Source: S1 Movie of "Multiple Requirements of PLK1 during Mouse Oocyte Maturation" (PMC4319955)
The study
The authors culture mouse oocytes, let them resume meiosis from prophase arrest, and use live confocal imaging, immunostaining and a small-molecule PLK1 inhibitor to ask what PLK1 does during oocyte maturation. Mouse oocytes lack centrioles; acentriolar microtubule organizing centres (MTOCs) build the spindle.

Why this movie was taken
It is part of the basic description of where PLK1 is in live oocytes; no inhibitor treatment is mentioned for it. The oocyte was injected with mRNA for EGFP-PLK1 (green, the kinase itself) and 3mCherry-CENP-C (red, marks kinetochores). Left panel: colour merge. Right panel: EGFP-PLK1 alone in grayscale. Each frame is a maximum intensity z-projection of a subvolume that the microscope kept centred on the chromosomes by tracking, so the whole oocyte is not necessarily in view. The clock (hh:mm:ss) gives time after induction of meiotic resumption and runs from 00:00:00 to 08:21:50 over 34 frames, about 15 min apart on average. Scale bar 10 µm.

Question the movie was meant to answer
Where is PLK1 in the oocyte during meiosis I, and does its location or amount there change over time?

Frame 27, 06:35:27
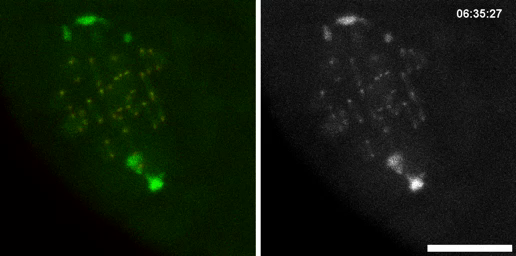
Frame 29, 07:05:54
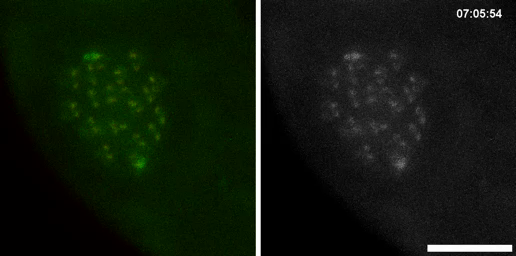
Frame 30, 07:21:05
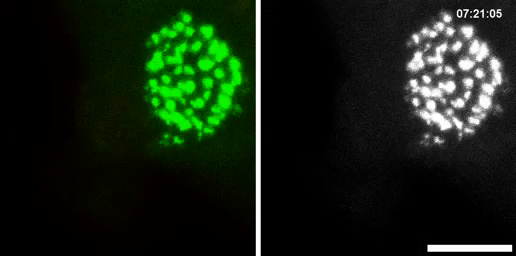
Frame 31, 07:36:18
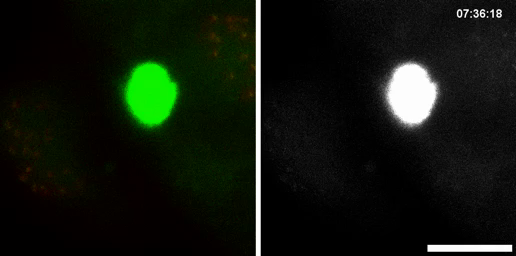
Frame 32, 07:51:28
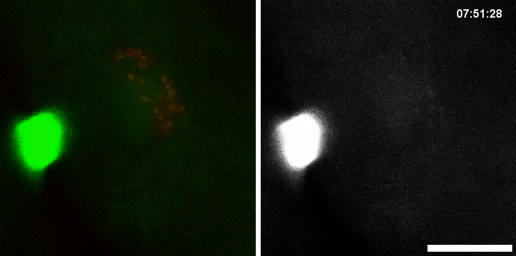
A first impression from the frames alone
The anaphase axis lies roughly perpendicular, in projection, to the late-metaphase axis: the spindle seems to turn from edge-parallel to edge-facing just before division. Seen: at 06:35 the pole-to-pole line runs largely alongside the nearest visible cell edge. At 06:50-07:05 the poles leave the imaged volume while kinetochores stay. At 07:36 the line joining the two kinetochore groups is turned by about 90 degrees from the 06:35 axis, and the outer group lies in a lobe on the side where the edge had been. The visible edge stays on about the same side through 07:05, which argues against simple in-plane rotation of the whole oocyte up to then. Established: mouse meiosis I spindles are usually described as migrating along their long axis, pole first; a parallel-to-perpendicular turn is better known from meiosis II. Inference: this spindle rotated, perhaps through depth, shortly before or at anaphase, rather than arriving pole first. Which original pole entered the polar body is unknown.

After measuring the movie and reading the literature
Egg spindle seems to turn towards the edge
In one mouse oocyte the flattened images show the division spindle lying along the cell edge until just before chromosomes separate and pointing towards it afterwards, but they cannot tell a turning spindle from a rolling cell, and sideways first-division spindles near the edge are already described.

What matters most is untested: whether the spindle turned relative to its own cell. This is one projected oocyte, sampled every 15 min, with no depth, membrane marker or landmark.

A mouse oocyte makes its first polar body by putting one end of the spindle into a bulge of the cortex. The reader saw the spindle lying along the cell edge in late metaphase and the separated chromosomes lined up towards that edge later. The projected change is there. The pole axis is 60-89 degrees from the edge direction in frames 17-27, ending at azimuth 115 degrees; in frame 31 the kinetochore groups lie on a line at 31 degrees, 84 degrees away and within 7-11 degrees of the earlier edge direction. Kinetochore pairs keep the old azimuth in frame 29 (119 degrees), while frame 30 shows defocused groups on the new one. The switch and anaphase onset share the interval 07:05-07:21, so 'before division' is not shown. Pole loss in frames 28-29 is at least partly PLK1 leaving the poles, as the paper reports.

Several measurements are unhelpful or contrary: edge fits failed in frames 30-31, and midzone shape does not prove an end-on view. The steady edge does not exclude rolling, because a rolling sphere keeps its outline, and the microscope re-centres on chromosomes.

Repeats are thin. Of three other control oocytes with visible cortex, one helps in part. S5 falls from 64 to 12 degrees off radial in one frame, but only 28 degrees of this is axis turn, and the angle rises again to 37-56 degrees. S6 migrates without turning its axis. S7 is equivocal. S3 and S4 show no cortex and no large turn at anaphase onset, though the S3 figure later swings by about 90 degrees and back.

I give 50 percent to a cortex-near, non-perpendicular spindle whose outer end moves into a protrusion, 35 to whole-cell rolling and 15 to projection. The mechanism is untested.

The source paper does not discuss this in the passages read; Fig 1, S1 Fig and Fig 5 were viewed, and Fig 5A prints an edge-parallel anaphase without comment. PMC6168559 already describes non-perpendicular MI spindles at the cortex, protrusion after pole anchoring, and earlier claims of a 90-degree turn. Rotation in meiosis II is well known. Nothing new is established.

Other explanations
Whole-oocyte rolling, about 35%. A sphere keeps its outline when it rolls, so the steady edge does not exclude it. For: possible foreshortening in frame 29 and defocused groups in frame 30; after anaphase the S3 control figure swings by about 90 deg and back; the S5 control axis overshoots the radial direction; the S5 reversine sets swing by eye. Against: the visible edge keeps its direction through frame 29, so rolling must act through depth, and roll alone about the in-plane line parallel to the edge would not change an axis lying along that line. Test needed: landmark or z-stack; not available.
Projection and cropping, about 15%: the true axis already had a large depth component and the polar-body direction was hidden. For: maximum projection, chromosome-centred subvolume. Against: 17-20 um projected length for over 2 h, near full MI spindle length (established knowledge).
Splice or wrong cell: not supported. The clock runs on and the midzone, edge and outer group are followed over frames 30-34, although the view shifts strongly between frames 29 and 30.

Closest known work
PMC6168559 (opened, passages) is the nearest. Same: untreated mouse MI oocytes, spindle angle to cortex at anaphase onset, cortically placed non-perpendicular spindles (midzone-to-cortex 7.1 um, n = 14; here about 10 um from kinetochore centre in projection); pole anchoring after anaphase onset followed by migration and protrusion gives extreme asymmetry. It also cites earlier claims that MI spindles lie parallel and rotate 90 deg after anaphase (ref 16, apparently Nevo 2010, not opened) and data against this. Differs: most of its spindles started anaphase perpendicular; size and migration analysis kept only spindles that stayed in plane. 
PMC3179692 (opened, passages): cap protrusion and one-sided furrow rotate the spindle, but in meiosis II. 
PMC8448345 (opened, passages): forces behind spindle rotation, in meiosis II. 
Left as new: nothing established; at most one EGFP-PLK1 oocyte with a projected 84 deg change within one interval.

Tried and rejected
Cell centre and depth from circle fits to the edge: radii 36-132 um, unusable. Edge direction in frames 30 and 31: fits failed. Vacuole tracking in S5 control: failed, so cell rotation was not subtracted. Automatic S5 reversine analysis: picked up the text label; only read by eye. S5 frame 57 fit: failed. Midzone spot count (114): contaminated by clock and scale bar, dropped. Kinetochore pair direction: incoherent in frames 20-28 (0.03-0.47), used only in frame 29. Midzone aspect ratio: does not discriminate view angle. S7 control: sets go from side by side to oblique within a steady outline, by eye only, no depth, equivocal. My first version counted S6 as a repeat; its lab axis hardly turns, so it is now counted against.

